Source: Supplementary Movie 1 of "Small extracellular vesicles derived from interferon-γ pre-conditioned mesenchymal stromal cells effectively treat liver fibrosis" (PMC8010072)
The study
The authors collect small extracellular vesicles (sEVs) released by human adipose tissue-derived mesenchymal stromal cells, with or without pre-conditioning of those cells with interferon-γ, and test what the vesicles do to macrophages, to hepatic stellate cells and in a mouse model of liver cirrhosis.

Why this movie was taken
It is the in vitro motility assay. Macrophages grown from the bone marrow of GFP-transgenic mice (green, GFP in the cells) were seeded in 24-well plates, given the additive, incubated for 240 min and then filmed by confocal microscopy. Three panels, left to right: Vehicle (PBS); sEVs (from untreated stromal cells); γ-sEVs (from interferon-γ pre-conditioned stromal cells). The vesicles are at 5 µg/ml and are not labelled. One image every 30 s; the printed clock runs from 0 to 30 min, apparently counted from the start of imaging after the incubation. Playback 300×. Scale bar 50 µm.

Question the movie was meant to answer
How do the macrophages behave, in movement and in shape, under each of the three conditions, and do the conditions differ?

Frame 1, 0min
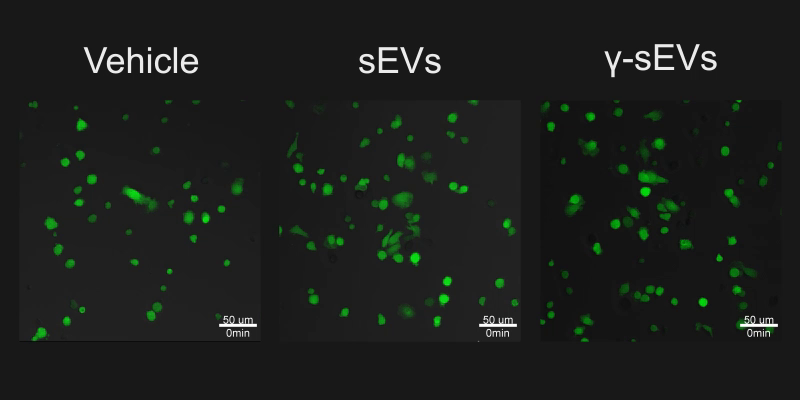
These are bone marrow-derived macrophages, phagocytes that crawl by pushing out actin-driven lamellipodia, gripping the substrate through integrins and retracting the rear with myosin. Rounded cells are weakly spread; flattened or elongated ones have engaged the surface, and in other work shape also shifts with activation state, though shape alone does not identify a phenotype. Stromal-cell vesicles carry proteins and RNAs that macrophages can bind or engulf, so the experiment asks whether that cargo, and its alteration by interferon-γ, changes motility and shape. The vesicles are unlabelled, so uptake cannot be seen here.

The cells have already had 240 min of exposure, so this is a treated state rather than a baseline. Cytoplasmic GFP shows mostly compact, round macrophages in all three conditions. With vehicle, nearly all are round, apart from one conspicuous elongated cell or cell group. With sEVs, several cells near the centre are spindle-shaped or broadly spread, their dimmer GFP probably reflecting thinner cytoplasm. With γ-sEVs, several cells likewise have irregular outlines or faint, spread skirts beside bright bodies. That hints at more spreading with vesicles, but the vehicle field holds fewer cells, and uneven seeding or local contact could contribute. Motility cannot be judged from one frame.

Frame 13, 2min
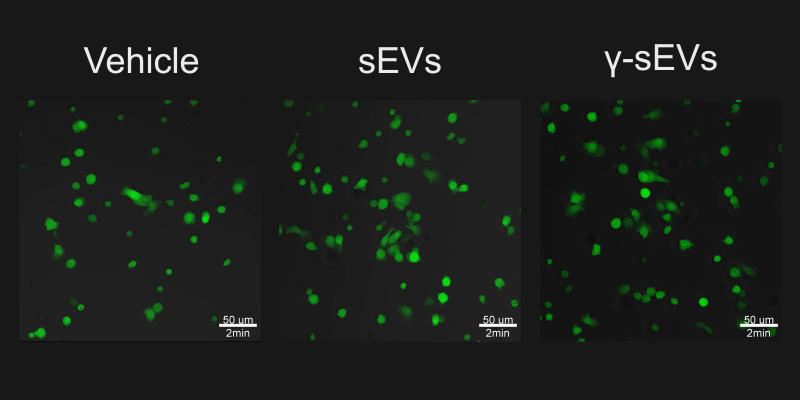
Over these two minutes the macrophages mainly remodel their edges, while most cell bodies stay within about one cell diameter of where they began. That fits adherent cells whose actin-driven lamellae extend and fold back faster than myosin can haul the body along; in other work, bone marrow-derived macrophages move slowly enough to be tracked over many hours (PMC3653827), so little travel is expected yet.

The γ-sEV cells show this most clearly: one with a bright body shifts its thin skirt from one side to the other, another broadens sideways, and a central cell keeps the tapered tail it already had while the sheet at its base narrows. With sEVs, the spindle-shaped and spread cells persist with modest outline changes. Vehicle cells stay mostly round, although their elongated cell or group also reshapes.

In the sEV field a small round cell fades into view and sharpens without crawling in from a neighbour, probably a loosely attached cell settling into the focal plane. Such arrivals should not count as migration. No difference in migration speed between conditions is established yet.

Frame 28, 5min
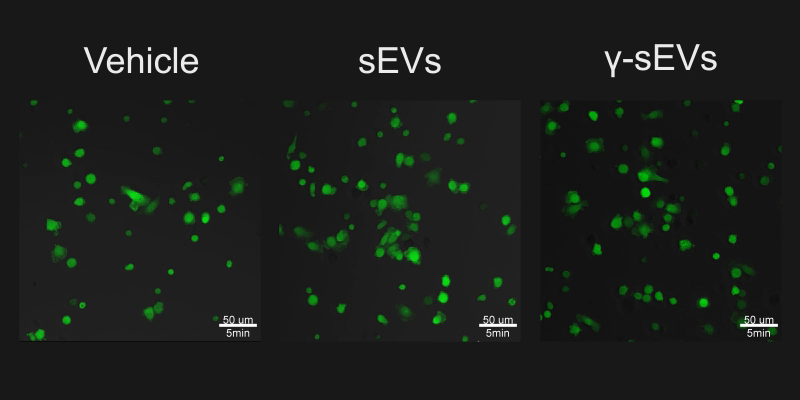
The macrophages are still mainly cycling their lamellae, but one sEV-treated cell now shows the start of real translocation. The elongated cell near the left margin of that field pulls in its trailing end by about 10 µm and broadens a dim front toward the neighbouring group, so its centre advances roughly 5 µm, near 2 µm/min. Front spreading coupled to rear retraction is true crawling. The cell ahead of it spreads a front the same way, but its body moves only about 2 µm, so attraction to neighbours is possible but unproven. At the edge of the central cluster, a bright, round cell spreads an irregular skirt, probably from new actin-driven protrusion.

With γ-sEVs, the central tailed cell, a dim macrophage partly covered by a brighter round one, narrows into a tapered process, while another cell withdraws its side skirt and compacts, so spreading is reversible and not steadily increasing.

Vehicle cells largely hold position, yet two or three develop ruffled margins and the elongated group changes outline. Spreading is therefore not vesicle-specific, which weakens the earlier contrast. One crawling cell in one field does not establish a speed difference.

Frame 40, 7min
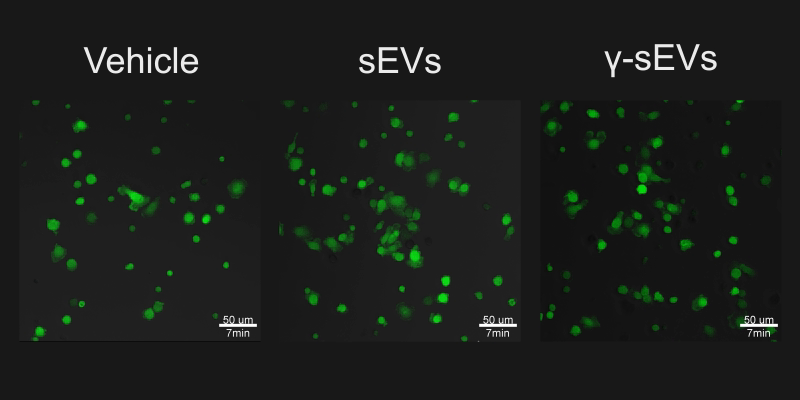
The macrophages continue to protrude far more than they travel, and with γ-sEVs the protrusion becomes more polarised. One cell with a square skirt concentrates it into two rounded lobes on the same side while its body hardly moves, as if actin assembly were confined to two competing fronts. A bright, nearly round cell spreads a broad skirt to one side, and a plump cell beside the central group elongates with thin sheets at both ends. Such sheets probably probe the substrate until adhesions let one front win; no cell here completes that step. The brightest round cell closes the gap to the central tailed pair, moving about 6 µm.

A compact, skirtless γ-sEV cell loses almost all its GFP between 5.5 and 6 min and leaves only a dark outline in the same place. Cytosolic GFP leaving this fast points to rupture of the plasma membrane, so this cell probably died by lysis; a shift in focus would not leave a sharp remnant.

With sEVs, the large spread cell above the cluster pushes a front toward it while another near the lower edge retracts. Vehicle cells change outline less, but spread cells persist there too, so a condition effect remains unproven.

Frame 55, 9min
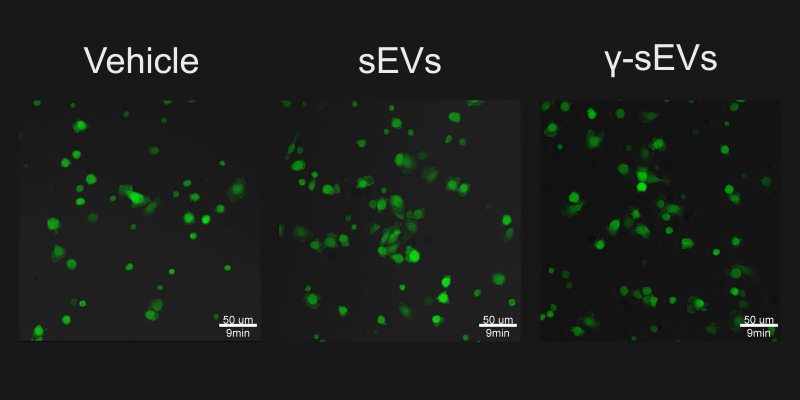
The γ-sEV-treated macrophages now move in two ways that are easy to confuse. In the lower row of cells, one leaves its solitary neighbour and comes up against the group beside it, covering about 8 µm. More than half of that comes in a single 30 s step just before 8 min, with no lamella visible ahead of it. That is too abrupt for lamellar crawling, so it probably slipped free or was pulled on contact. Nearby, a dim elongated cell draped over a round neighbour spreads a thin fan away from it after 8 min, the first step of a true crawl.

Elsewhere under γ-sEVs, protrusion does not become travel. The two-lobed cell merges its fronts into a broad skirt around the body, so neither lobe won, and the cell with a one-sided skirt keeps it while its body stays anchored. The upper cell of the pair at the left withdraws its skirt and compacts.

With sEVs, the large spread cell above the cluster draws in its far side and narrows, leaving one front that points at the cluster; its body has yet to follow. A compact sEV cell loses its GFP within about a minute at 7 min, probably by membrane rupture. Vehicle cells mostly hold position with modest outline changes. Crawling in either vesicle field is still confined to a few cells.

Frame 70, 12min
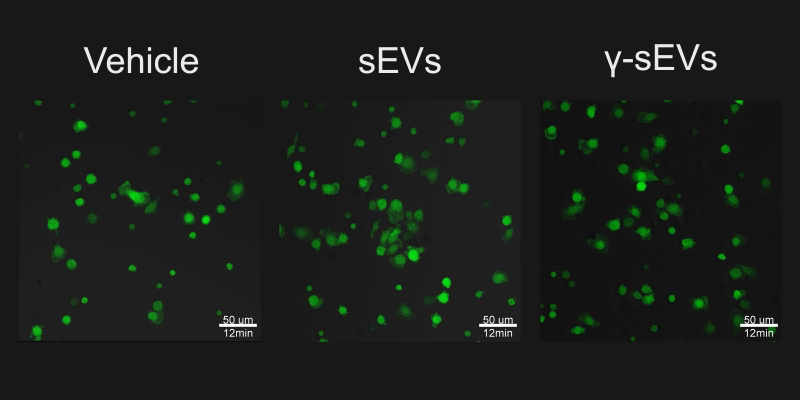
The macrophages now give a clear crawl in the sEV field. The large spread cell above the cluster lays a broad lamella toward its neighbours and its bright body follows by about 5 µm, roughly 2 µm/min. Actin assembly has held one front long enough for adhesions to bear load and for contraction to bring the body up.

The γ-sEV cells are still testing and abandoning fronts. A cell near the upper left corner draws in the skirt around its body, then pushes out a single broad lobe on one side. A formerly compact cell below the central group spreads a wide skirt. The cell at the lower right that had kept a one-sided skirt pulls it in and starts a smaller rim on the opposite side. The dim cell draped over its round neighbour keeps its thin fan pointed away.

A small, almost skirtless γ-sEV cell shifts about 9 µm, mostly after 10 min, turning angular as it goes. Its round neighbours stay put, but without a lamella it may be crawling or merely loosely attached. A few small vehicle cells also shift, up to about 8 µm, so displacement alone is not evidence of a vesicle effect. One small vehicle cell dims sharply from about 11 min, probably leaking GFP through a failing membrane.

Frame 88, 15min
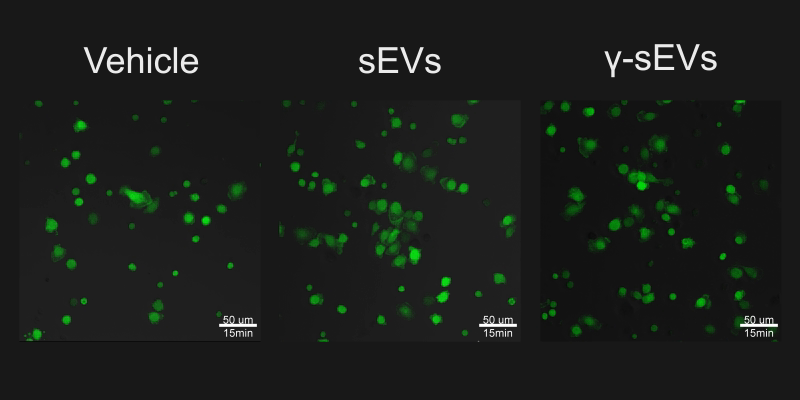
The sEV macrophage above the cluster keeps crawling: its body advances another 4 µm or so, about 10 µm since 9 min, behind a curved, ruffled edge that now meets the upper cells of the cluster. Ruffling there probably means the front is lifting where neighbours resist it.

With γ-sEVs, the dim elongated cell also crawls, moving its body several micrometres away from the round neighbour it was draped over and drawing its rear into a thin thread. That is the sequence expected when front adhesions hold and the rear releases last. The cell near the upper left enlarges its one-sided lobe into a broad fan, yet its body edges only about 2 µm toward it. The cell nearer the corner withdraws the crescent-shaped skirt below it and rounds up, while another above the central group widens its skirt. In the pair at the left, the upper cell spreads again toward its partner, so its earlier compaction was not final. The small angular cell nearly stops.

The vehicle elongated group also reorganises, drawing in a lobe at one end as a thin sheet becomes clearer at the other. A few small vehicle cells shift roughly 6 µm. Both vesicle fields now hold a clear crawler, but so few cells do not establish faster migration.

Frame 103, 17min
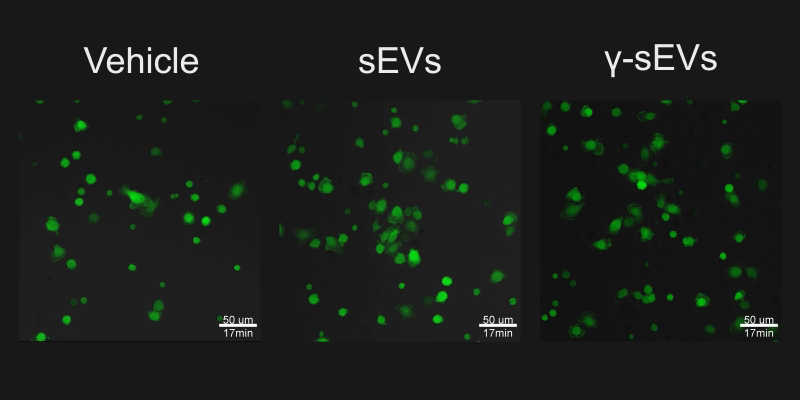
The sEV macrophage above the cluster goes on pulling itself into its own front: its body advances about 4–5 µm, and the ruffled edge below it shortens into a broad base under a narrow top. It brings this cell up against the cluster.

The upper-left γ-sEV cell changes its mind instead. Its fan collapses and, from about 15.5 min, a new lobe grows on the opposite side, so that front had not been anchored well enough to commit the cell. A round γ-sEV cell below the central group elongates to a tapered end. With sEVs, the brightest cell at the cluster's lower edge extends a dimmer skirt beneath its body, while another bright cell farther down loses its spiky margin and rounds up.

The vehicle field shows a different kind of movement. Several small, round cells shift up to about 7–9 µm, mostly in the same direction and without visible lamellae, while larger neighbours stay put; weak attachment and slight fluid flow would probably do this. One of them loses all its GFP between 15.5 and 16 min and leaves a faint remnant, and a second begins to dim after 16.5 min. Cytosolic protein escaping this fast implies membrane rupture, as in other lytic macrophage deaths (PMC10611922). So some small, round cells here are dying, not migrating.

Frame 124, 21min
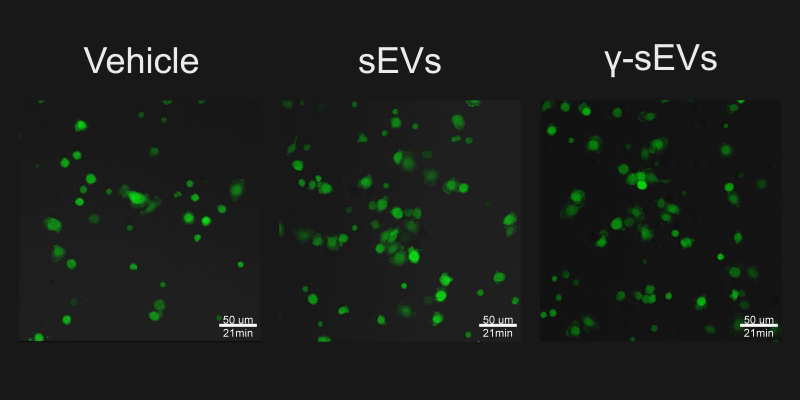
The upper-left γ-sEV macrophage now follows its new front, though only slightly. Its body edges roughly 3–4 µm into the lobe it grew on the opposite side from its earlier fan, at about 1 µm/min. Meanwhile the lobe slides around the cell's edge and shrinks. Protrusion that travels around the margin gives adhesions little time to mature under one front, which probably explains why so much lamella yields so little travel.

The sEV cell above the cluster does the reverse: by about 18 min it draws in its broad base, rounds up and stops at the cluster, ending its bout of crawling. A spread sEV cell to the left of the cluster draws in its skirt as a bright, round cell farther down gains small projections.

The elongated γ-sEV cell below the central group rounds up, while the flatter cell beside it raises a tapered process toward it. The upper cell of the left pair shifts a few micrometres sideways, and the lower-right cell withdraws most of its skirt.

Small, round cells again move without lamellae: vehicle cells creep up to about 6 µm, mostly in a shared direction, and one γ-sEV cell near the upper left glides about 13 µm. Passive drift still fits best. The second dimming vehicle cell is almost empty of GFP by 19 min, a slower leak than the first.

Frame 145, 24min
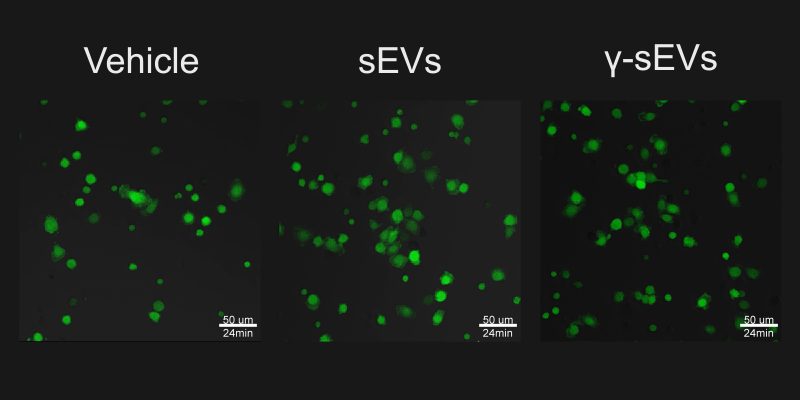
The spread macrophages keep remodelling around nearly fixed bodies, while the farthest-moving cells are small, round ones without visible lamellae. One vehicle cell glides roughly 9 µm at about 3 µm/min, passing cells that do not move. In the sEV field, small cells below and beside the cluster shift 8–10 µm, mostly in another shared direction, and a small γ-sEV cell moves about 7 µm. The GFP-empty remnant of the vehicle cell that lost its fluorescence near 16 min also creeps several micrometres the way its neighbours go, and a burst cell cannot crawl. Weak adhesion and local fluid flow therefore probably explain this in all three wells, so tracking that included these cells would overstate migration.

With sEVs, a round cell below and to the left of the cluster spreads a new thin skirt on one side, probably by actin assembly, whereas an elongated neighbour rounds up and a spiky cell smooths its margin. The former crawler above the cluster moves about 4 µm farther in without a broad lamella. With γ-sEVs, the upper-left cell loses its last lobe by about 22 min and grows another on the side it had used first. The tailed central cell keeps its process and the left pair draws closer. One spread vehicle cell narrows. Remodelling continues in every condition but is weakest with vehicle.

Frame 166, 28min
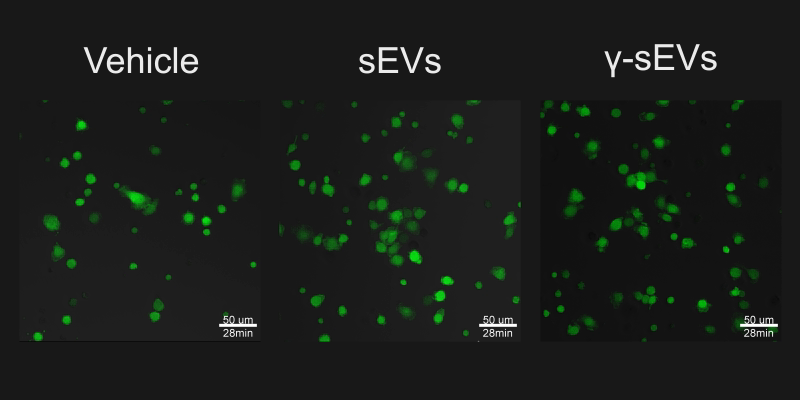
The γ-sEV macrophages are again withdrawing some fronts and extending others around nearly stationary bodies. The cell above and to the right of the central group pulls in its broad skirt and turns compact and spiky, mostly after 26 min. The lower-right cell also loses most of its skirt, whereas the round cell below and to the left of the central group regrows a tapered end. In the left pair, the upper cell becomes angular as it spreads. The upper-left cell's lobe slides from one flank to the underside while its body moves barely 1–2 µm. Local actin assembly and actomyosin contraction probably alternate here without producing sustained travel. The central tailed cell keeps its process, so some extensions are stable for minutes.

The vehicle elongated group narrows into a smoother wedge with one tapered end, so polarised remodelling needs no vesicles. Several small, round vehicle cells shift about 8–12 µm in a shared direction, and a small γ-sEV cell moves about 8 µm, again more consistent with drift than with crawling. The faint remnants of the two burst vehicle cells creep with them, which supports this.

The sEV cluster stays together. Reshaping is as lively with sEVs as with γ-sEVs and weaker with vehicle, but no adherent cell makes a long crawl here in any condition.

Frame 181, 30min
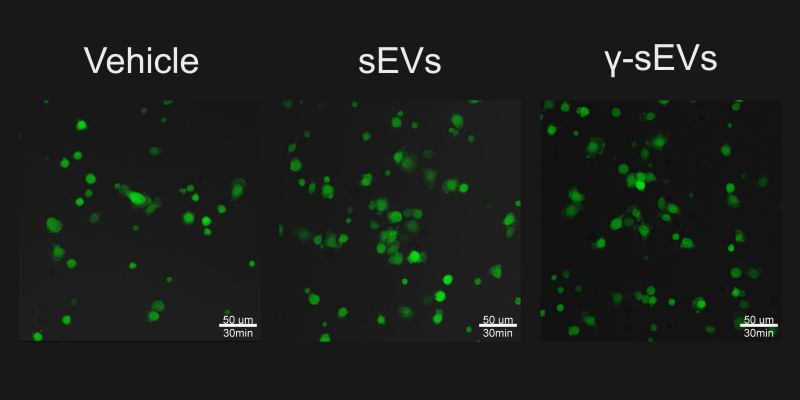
The macrophages end the recording still extending and withdrawing lamellae around nearly fixed bodies. In the sEV field, the brightest cell at the cluster's lower edge pushes a dimmer, lumpy lobe to one side, mostly after 29 min. This is probably new actin-driven protrusion, though a dim neighbour emerging from behind it is possible. An oval sEV cell below rounds up.

With γ-sEVs, the cell above and to the right of the central group regrows a broad, thin skirt after its recent collapse, so that withdrawal was a phase of the cycle. The upper-left cell holds a lobe on its underside and grows another on one flank, again with little advance. The vehicle elongated group roughens and spreads a ragged sheet at one end.

Two small, round vehicle cells approach each other by several micrometres from opposite sides. Uniform drift alone does not explain this, but such cells also jitter independently, so loose attachment remains a sufficient cause and amoeboid crawling only a possibility. Overall, every condition remodels, and the adherent cells do so about equally under the two vesicle treatments and less with vehicle. Their bodies also shift more in the vesicle fields, though cell density differs and one field per condition cannot prove a treatment effect.

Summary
Macrophages move by pushing out actin-driven lamellipodia, anchoring them through adhesions and pulling the body forward with myosin. Here the first step was common and the last uncommon. At 0 min, after 240 min of exposure, most cells were round in every condition, with more spindle-shaped or spread cells in the vesicle fields. The clearest crawl was by a large sEV-treated cell above the central cluster: it aimed a lamella at the cluster from about 6 min, moved its body roughly 14 µm into it between 9 and 18 min, then rounded up. A dim γ-sEV cell crawled off its round neighbour between about 8 and 16 min, drawing out a thin rear thread. Otherwise, spread cells mostly extended and withdrew lamellae around nearly fixed bodies. One upper-left γ-sEV cell built a fan by 13 min, abandoned it, grew a lobe on the opposite side from 15.5 min, edged 3–4 µm into that, then moved the lobe around its margin to the end. Vehicle cells remodelled less, apart from the elongated group and a few others. Small round cells glided without lamellae, most clearly with vehicle after 15 min, and five cells abruptly lost their GFP.

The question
The movie answers this partly. Among adherent cells, outlines changed by about 8% of their area per minute with vehicle and about 18% and 17% with sEVs and γ-sEVs. Bodies moved at about 0.26, 0.47 and 0.58 µm/min over two-minute windows. Net travel over 30 min stayed small (medians near 2, 4 and 3 µm), but 0 of 20 vehicle, 6 of 33 sEV and 6 of 36 γ-sEV cells moved 8 µm or more. So in these fields vesicle-treated macrophages are livelier than vehicle cells, and the difference holds for cells not touching a neighbour. Shapes are also somewhat less round with vesicles, while spread area does not clearly differ. The two vesicle treatments cannot be ranked. One field per condition, unequal cell density and no pre-treatment frames prevent a causal conclusion.

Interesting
First, spread macrophages protrude far more than they travel, and a lobe can circle the cell instead of committing to one front. Short-lived adhesions may be the limit, or the cells may be surveying locally. I am confident of the pattern, not the cause. Imaging actin and paxillin, with graded integrin ligand or mild myosin inhibition, would test it.

Second, small, round, skirtless cells travel farthest: one vehicle cell shifts over 30 µm, mostly after 15 min, while spread neighbours stay put. Passive drift is likely, because the empty remnants of burst cells move the same way, although independent jitter adds to it. Counting these cells would hide or reverse a real effect, since they drift most in the vehicle field. Inert beads, gentle washing and actin inhibition would separate the causes.

Third, cells lose GFP suddenly in every condition: one with γ-sEVs (near 6 min), one with sEVs (near 7 min) and three with vehicle (near 11–12, 16 and 17–19 min), some within 30 s. Escape of cytosolic protein marks lytic death in other macrophage work (PMC10611922), so membrane rupture is probable; its trigger, perhaps handling or light, is unknown. Five events are too few to compare conditions. A viability dye and lower light exposure would test this.

